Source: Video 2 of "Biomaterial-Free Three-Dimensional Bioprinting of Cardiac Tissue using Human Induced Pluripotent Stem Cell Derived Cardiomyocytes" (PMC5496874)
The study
The authors differentiate human induced pluripotent stem cells (from blood cells of a healthy donor) into cardiomyocytes with two small molecules that modulate Wnt signalling (CHIR99021, IWR-1). They mix the cardiomyocytes with fibroblasts and endothelial cells into spheroids, and assemble the spheroids into cardiac patches with a 3D bioprinter.

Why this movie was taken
It is part of the quality control of the cardiomyocytes before spheroids are made. It shows flat (2D) cultures, not spheroids or printed patches. Images are greyscale video microscopy with no fluorescent marker described. The supplement lists four parts, A to D, one per culture grade; they appear to play one after another at full frame, with the grade printed on the image (first frame Grade A, last frame Grade D). Scale bar 500 µm. Frame interval, playback speed and culture age are not stated; many frames in the file are repeats.

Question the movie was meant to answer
In each graded culture, is there spontaneous contraction, and if so, how is it distributed across the field?

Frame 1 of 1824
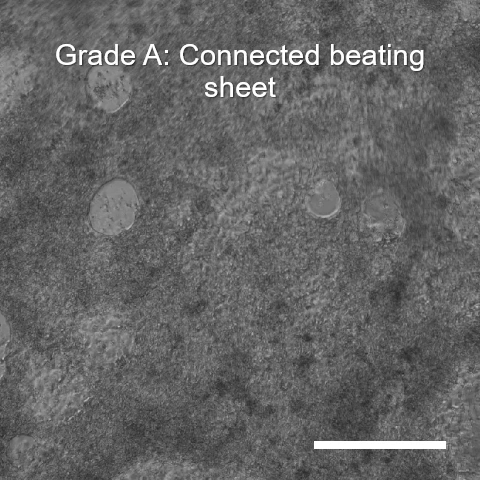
This culture is a sheet of human cardiomyocytes made from induced pluripotent stem cells by switching Wnt signalling on (CHIR99021) to form mesoderm, then off (IWR-1) to steer it toward heart muscle. In such cells generally, spontaneous depolarisation opens calcium channels, release from a still immature sarcoplasmic reticulum adds a smaller share than in adult muscle [PMC9504605], and calcium binding to troponin lets myosin pull on actin; calcium removal then relaxes the cell. Gap junctions pass the impulse between neighbours and adherens junctions pass the force, so a well-coupled sheet contracts as one tissue, while non-muscle cells or gaps can break it into separate beating islands. The movie asks which of these each graded culture does, before its cells go into spheroids.

In this Grade A culture the cells form a dense, nearly continuous layer across about 1.8 mm, so crowded that single-cell borders cannot be made out; darker patches are probably thicker, piled-up cells. A few rounded, sharp-edged openings, roughly 120–210 µm wide, interrupt it. They are probably cell-free gaps whose rims are held taut by the surrounding tissue, though fluid-filled blisters are possible. Cell texture in the upper part is smeared into streaks while the rest is sharp, a hint that tissue there is already moving, but one unlabelled still shows neither cell identity nor a beat; "connected beating" is so far the authors' label.

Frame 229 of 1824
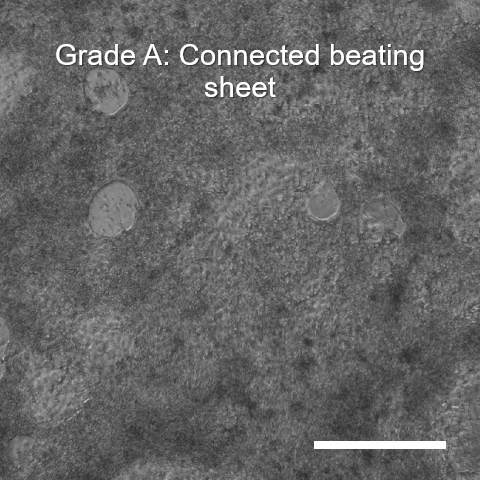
The Grade A sheet beats as one linked tissue, again and again. Eleven displacement peaks fall between frames 25 and 217, about one every 19–20 frames, and tissue in nearly the whole field takes part. At each beat the cells are drawn along one axis and return: roughly 35–40 µm in the lower centre, about 15 µm around the openings, and less than 10 µm in the lower-left tissue. Stage drift would carry everything equally, so this graded, repeating pull fits cardiomyocytes shortening and dragging attached neighbours. Tissue between the openings and the lower centre shortens by several percent at a peak, while tissue nearer the lower border is stretched by a similar amount. Frame 229 catches the sheet near rest.

The beat is not quite simultaneous. Tissue at the upper right peaks first, and the lower and left tissue about two frames later, a tenth or more of a cycle, in beat after beat. That order fits an impulse spreading across a coupled sheet, probably from beyond or near the upper edge, though slower force transmission could add to the delay. The upper-right tissue also swings about 10 µm past rest afterwards. In other hiPSC-cardiomyocyte layers on rigid plastic, neighbours of unequal strength stretch one another and give such multiphasic motion even with identical action potentials [PMC9299844]. The rate in real time is unknown.

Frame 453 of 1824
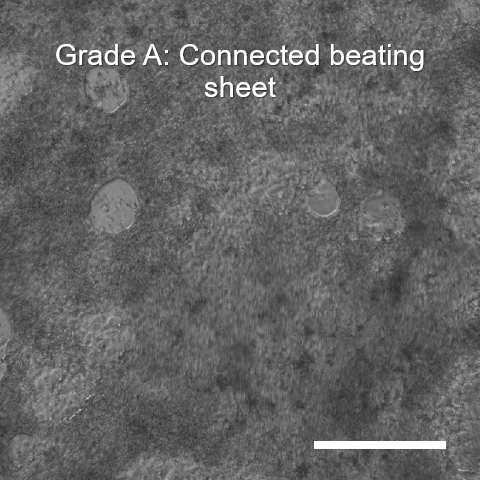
The Grade A sheet keeps up the same regular beat, so the rhythm is sustained and not a single bout. Displacement peaks return at about the same spacing, at 237, 257, 273, 293, 313, 333 and 353, then 389, 409, 429 and 453. Between 353 and 389 one beat is probably hidden, because the image is held at 365–369 and then jumps to tissue already re-lengthening. A true pause of the cells is therefore not shown. Between beats every region comes back close to the same place, which marks the relaxed position.

The pattern of each beat also stays constant: the lower centre is drawn furthest, the openings travel about 15 µm with their surroundings and nearly keep their outlines, and the lower-left tissue moves least. At 453 the sheet is again near a peak, with cells in the lower centre blurred by their own speed. The upper-right tissue keeps leading by a couple of frames.

Such a fixed order over many beats suggests one dominant pacemaker site whose impulse crosses the sheet through gap junctions, since separate pacemakers would usually slide out of step. This supports a connected beating sheet, although electrical activity itself is not recorded and the small offset could be partly mechanical.

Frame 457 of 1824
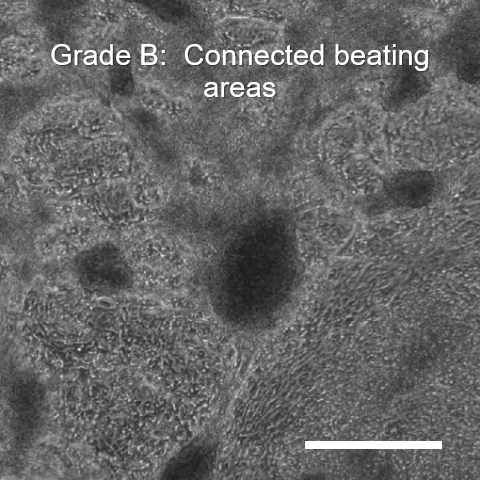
The movie now switches to a different culture, Grade B, so nothing here developed from the Grade A sheet. These cells have organised less evenly. Dense mounds, the largest about 300 by 450 µm, block the light and are probably many cells thick, formed where cells piled up or pulled together, though trapped dead cells could add to the darkness. Between them lie coarse, granular patches with rounded borders, and beside the largest mound a band of cells lies aligned in slanting rows. That alignment suggests tension or stretched, possibly non-muscle cells, but without a marker cell type is a guess.

No cell-free gap clearly separates these regions, so force and perhaps impulses could cross between them. In other cardiac cultures, fibroblast-like bridges conduct more slowly than muscle and can delay or block a beat. "Connected beating areas" is the authors' label; this view shows patchy tissue, but not yet contraction.

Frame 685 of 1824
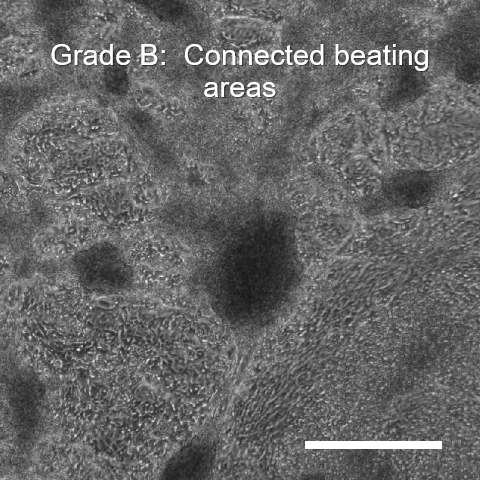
The Grade B culture is beating, and its tissue holds at least two different rhythms. Tissue above the largest mound contracts in groups of three, at 481, 505 and 525, then 565, 589 and 613, then again from 649. Beats within a group are 20–24 frames apart and the pause between groups is about 40. At each beat its cells smear into streaks, and attached clumps are pulled by up to about 20–35 µm and recoil. The upper-right corner often leads by about 4 frames, tissue left of the mound follows about 4 frames behind the centre, and the left edge later still. This ordered spread suggests one impulse crossing linked areas.

The strand below the mound and tissue along the lower-left edge keep a separate, even beat, one every 28 frames or so, moving by 10 µm or more while the upper tissue may be at rest. They probably have their own pacemaker. The granular patch between them hardly shifts inside (under 1 µm), and most of the aligned band does not move at all, so these are probably non-muscle, quiet or firmly anchored.

The doubled pause fits a source firing about every 21 frames with every fourth impulse failing, as conduction block can produce, but a pacemaker that pauses would look the same.

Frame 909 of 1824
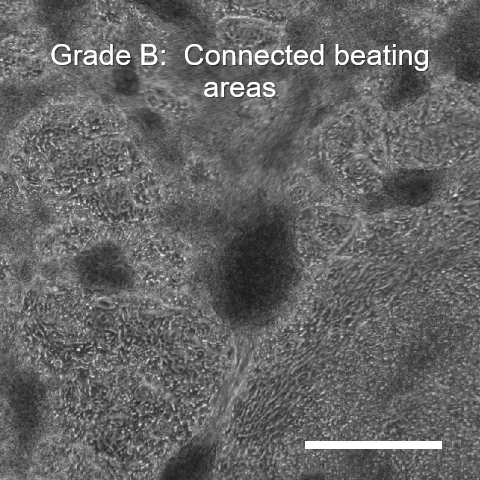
The Grade B tissue keeps both rhythms, so the separate beating areas are stable. The upper tissue contracts at 697, then in groups at 737, 761 and 785 and at 821, 845 and 869, and begins another group by 909. The strand below the mound and the lower-left edge go on every 28 frames or so, at times while the upper tissue rests.

By 909 a dark clump at the upper left has been drawn about 30 µm toward the moving centre and the one above the mound about 15 µm; in the strongest beats they reach about 35 and 20 µm. The rounded patch beside them moves at its inner edge but hardly at its outer edge, so the pull fades with distance, as expected when attached tissue stretches around contracting muscle. The strand's own displacement follows its separate rhythm, so it is not simply tensioned by the upper beat. The interior of the lower-left patch and most of the aligned band stay still.

Three upper beats and three lower beats fill the same cycle of about 85 frames, over and over. The two areas may therefore influence each other, through weak electrical coupling or stretch, rather than fire wholly independently; similar rates by chance remain possible. "Connected areas" thus holds within the upper region, and only partly between regions.

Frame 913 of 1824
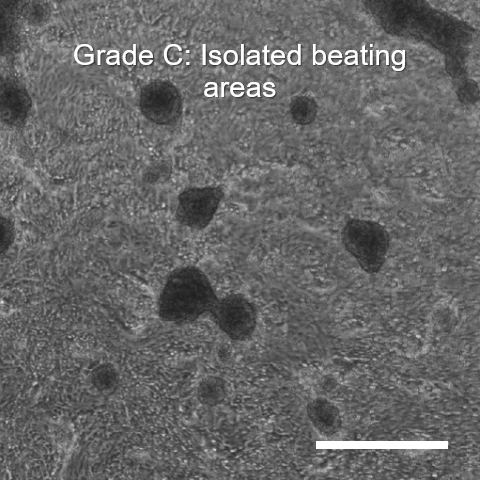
The movie now switches to a separate culture, Grade C, so this is not a later stage of the Grade B tissue. Its cells form a fairly even granular layer, dotted with compact dark clumps about 100–210 µm across that are probably many cells thick. Their rounded, sharp outlines suggest that cohesive cells have drawn together under their own tension, while the pointed corners of a few may mark where attached neighbours pull on them. Two clumps are joined by a short neck, which could be a fusion or a shared strand of tissue, and a long ridge crosses one corner.

The clumps might hold the cardiomyocytes, with non-muscle or weakly coupled cells between them, but without a marker the reverse is equally possible. The layer has no obvious gaps, so any isolation of beats would have to come from poor coupling or non-contractile cells rather than bare space. "Isolated beating areas" is still only the authors' label, as no contraction is visible yet.

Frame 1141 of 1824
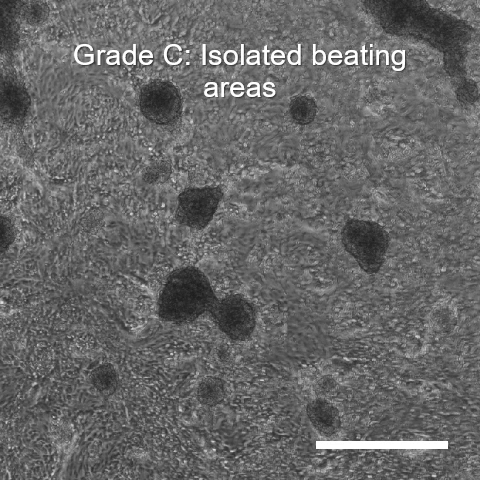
The Grade C tissue does beat, as many small areas that keep different rhythms. The movements are slight, about 0.5–2 µm for most clumps and up to 3–4 µm for the upper-left edge clump and the tip of the corner ridge, so they show mainly as repeated shifts of clump borders. The upper-left edge clump contracts about every 27 frames; the mound lower on that edge only every 44–60; the corner ridge and the round clump near the top each about every 40; the joined pair and the clumps below it about every 40–50.

The ridge and the round clump start out of step, with peaks at 1005 and 1017, and coincide at 1129, as separate pacemakers of slightly different rate would. The clumps are thus contractile, which makes them the likely home of cardiomyocytes. The layer between them moves far less, and in the spot beside the joined pair no regular beat stands out, so force from each clump dies out nearby.

The joined pair and its neighbours beat nearly together by 1125–1133, though at 985–1005 they had peaked one after another. They may be loosely coupled through the layer, or simply have similar rates. Isolated beating is therefore visible here, with many pacemaking sites and little sharing of the impulse across the field.

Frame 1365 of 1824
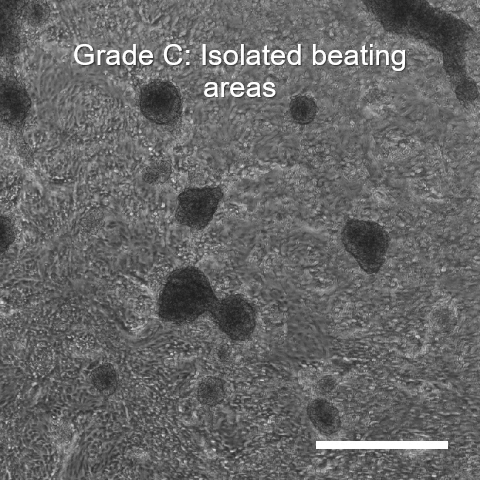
The Grade C areas go on beating separately, and some now skip or pause while their neighbours continue. The corner ridge contracts at 1169 and next at 1241, missing a beat near 1205, yet the small clump beside it contracts at 1209 and the round clump at 1213. A missed beat that neighbours do not share argues strongly that the ridge does not take its rhythm from a common source; its own pacemaker may have paused, or an impulse may have been blocked. The upper-left edge clump keeps the fastest beat, about every 27 frames, and the mound lower on that edge the slowest, about every 52–56.

The joined pair and nearby clumps beat at roughly similar intervals of 40–50 frames, but their order changes. Near 1177 they contract almost together, whereas the pointed clump above the pair leads at 1297, the pair follows at 1309–1313 and a clump below at 1325. The pair then stays quiet to 1365, while the ridge and a lower clump contract again. This fits weak, delayed coupling between clumps, probably through poorly conducting cells of the layer, although loosely matched independent pacemakers are possible. Displacements remain about 0.5–4 µm, so each area strains only its immediate surroundings.

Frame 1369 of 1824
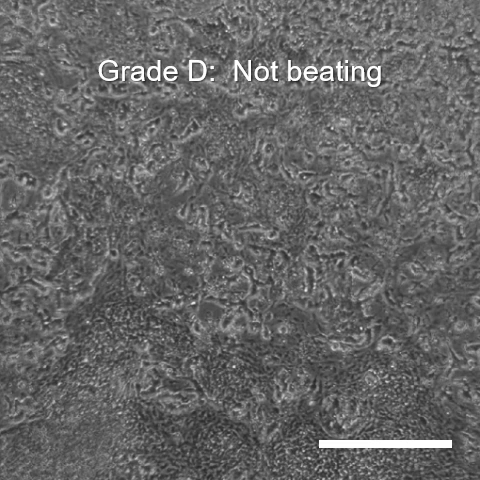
The movie now switches to another separate culture, Grade D, so the Grade C clumps have not dissolved or spread. These cells form a flatter, mixed layer with no compact dark mounds. Finely cobbled, tightly packed cells occupy much of the lower part, while elsewhere smoother patches are broken by short, bright-rimmed ridges and rings, probably folded or loosely attached cell edges and rounded cells.

Such a mixture could arise if Wnt activation or later inhibition was mistimed or uneven, leaving many cells outside the cardiac lineage. Yet cardiomyocytes could be present but too few, immature or poorly coupled to deform the layer, and flatness alone does not exclude them. The layer looks largely continuous, so bare gaps are unlikely to explain an absence of beating. "Not beating" is the authors' label; only later samples of this culture can test it.

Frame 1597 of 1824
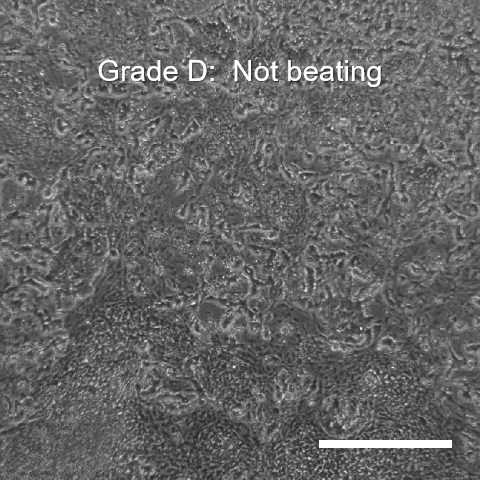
The Grade D cells show no contraction across this interval. The rings, short ridges and smooth flat cells stay in place, and the border between the cobbled and smoother regions does not bend. No patch smears into streaks as in Grades A and B, and no site shows the small repeating shifts, only a micrometre or so, that the Grade C clumps made. The grain only looks crisper after the first frames, as in Grade C, which is probably compression.

This supports "not beating": contractions like those of Grade C lasted a dozen or more frames and should have been caught, though a single very brief or sub-micrometre twitch could still escape. The simplest reading is that few cells became working cardiomyocytes. Cells with too few assembled sarcomeres, or muscle that is quiescent because it lacks spontaneous pacing, would look the same. Calcium signals without shortening would also be invisible here, so stillness shows missing mechanical output, not which step failed.

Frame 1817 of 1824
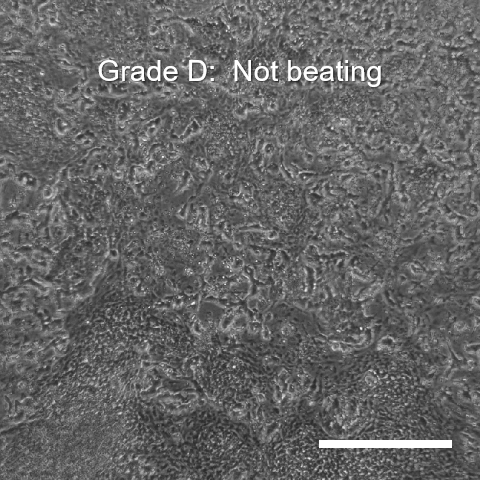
The Grade D cells stay mechanically silent to the end of their clip: the rings, ridges, packed cobbled cells and the border between regions hold their positions, with no blur, local pull or rhythm. A second still interval makes even a small, slowly beating patch unlikely, though a rare or very brief twitch could be missed, and the reason for the silence remains open.

Across the four separate cultures, both the movement and its coordination fall with grade. Grade A beat across nearly the whole field with one regular rhythm. Grade B pulled strongly, but in regions with at least two rhythms and with still tissue between. Grade C beat as many small areas, each moving about 0.5–4 µm at its own pace, and Grade D did not beat. That order fits fewer working cardiomyocytes, poorer coupling, or both. The differing rhythms in B and C point to poor coupling in particular, because cells there plainly contract yet do not share one pacemaker, while the silence of D says nothing about coupling. Motion alone still cannot show the electrical events directly.

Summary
Cardiomyocytes generally beat when spontaneous depolarisation raises calcium and myosin pulls on actin; gap junctions can share the impulse and adherens junctions the force. The movie shows only the mechanical result, in four separate cultures. Times are frame numbers because the frame interval is unknown.

In Grade A (frames 1–453), a dense sheet beat about every 19–20 frames over nearly the whole field, moving up to 35–40 µm in its lower centre; the upper right led the lower and left tissue by about two frames. In Grade B (457–909), tissue above a large mound beat in groups of three separated by a pause, pulling clumps by up to 20–35 µm, while a strand below the mound and the lower-left edge kept a separate beat about every 28 frames; most of an aligned band and the inside of a granular patch stayed still. In Grade C (913–1365), clumps and edge tissue beat as many small areas, moving about 0.5–4 µm at different rhythms. In Grade D (1369–1817), a mixed layer showed no contraction. Movement and coordination therefore both fell with grade, probably through fewer working cardiomyocytes, poorer coupling, or both.

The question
The movie answers this well for mechanical beating. Grade A contracts spontaneously as one connected sheet, with one rhythm and a constant order across the field (peaks from 25 to 453; one beat probably lost to held frames at 365–369). Grade B contracts in connected areas: an ordered spread within the upper region (481–909), and a second region at another rhythm. Grade C contracts in isolated areas: the upper-left edge clump about every 27 frames, the corner ridge and round clump about every 40, the joined pair about every 40–50, and a mound on the edge about every 44–60. Grade D shows no contraction from 1369 to 1817 by measures that do detect Grade C's beats, though a very brief or sub-micrometre twitch could be missed. Rates in real time and electrical synchrony cannot be judged.

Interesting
In Grade A, upper-right tissue peaks first and then swings about 10 µm past rest in each beat. A travelling impulse with unequal contraction strength would do this; on rigid plastic, neighbours can stretch one another despite identical action potentials [PMC9299844]. The order is secure, its cause uncertain. Voltage imaging together with strain mapping would separate conduction from passive pull.

In Grade B, three grouped upper beats and three evenly spaced lower beats share a cycle of about 85 frames (481–909). The upper source may fire about every 21 frames with every fourth impulse blocked, and the two regions may influence each other. The timing is well supported, the mechanism a guess. Voltage imaging, pacing one region, and cutting the tissue between them would test it.

In Grade C, the corner ridge misses a beat near 1205 while the small clump beside it and the round clump still contract (1209–1213), yet the joined pair and its neighbours often fire close together (1125–1133) or in sequence (1297–1325). Coupling may be absent in some places and weak in others. The separate timing is secure, the cell types unknown. Calcium imaging, gap-junction block, then troponin T, vimentin and connexin 43 staining of the same field would test it.

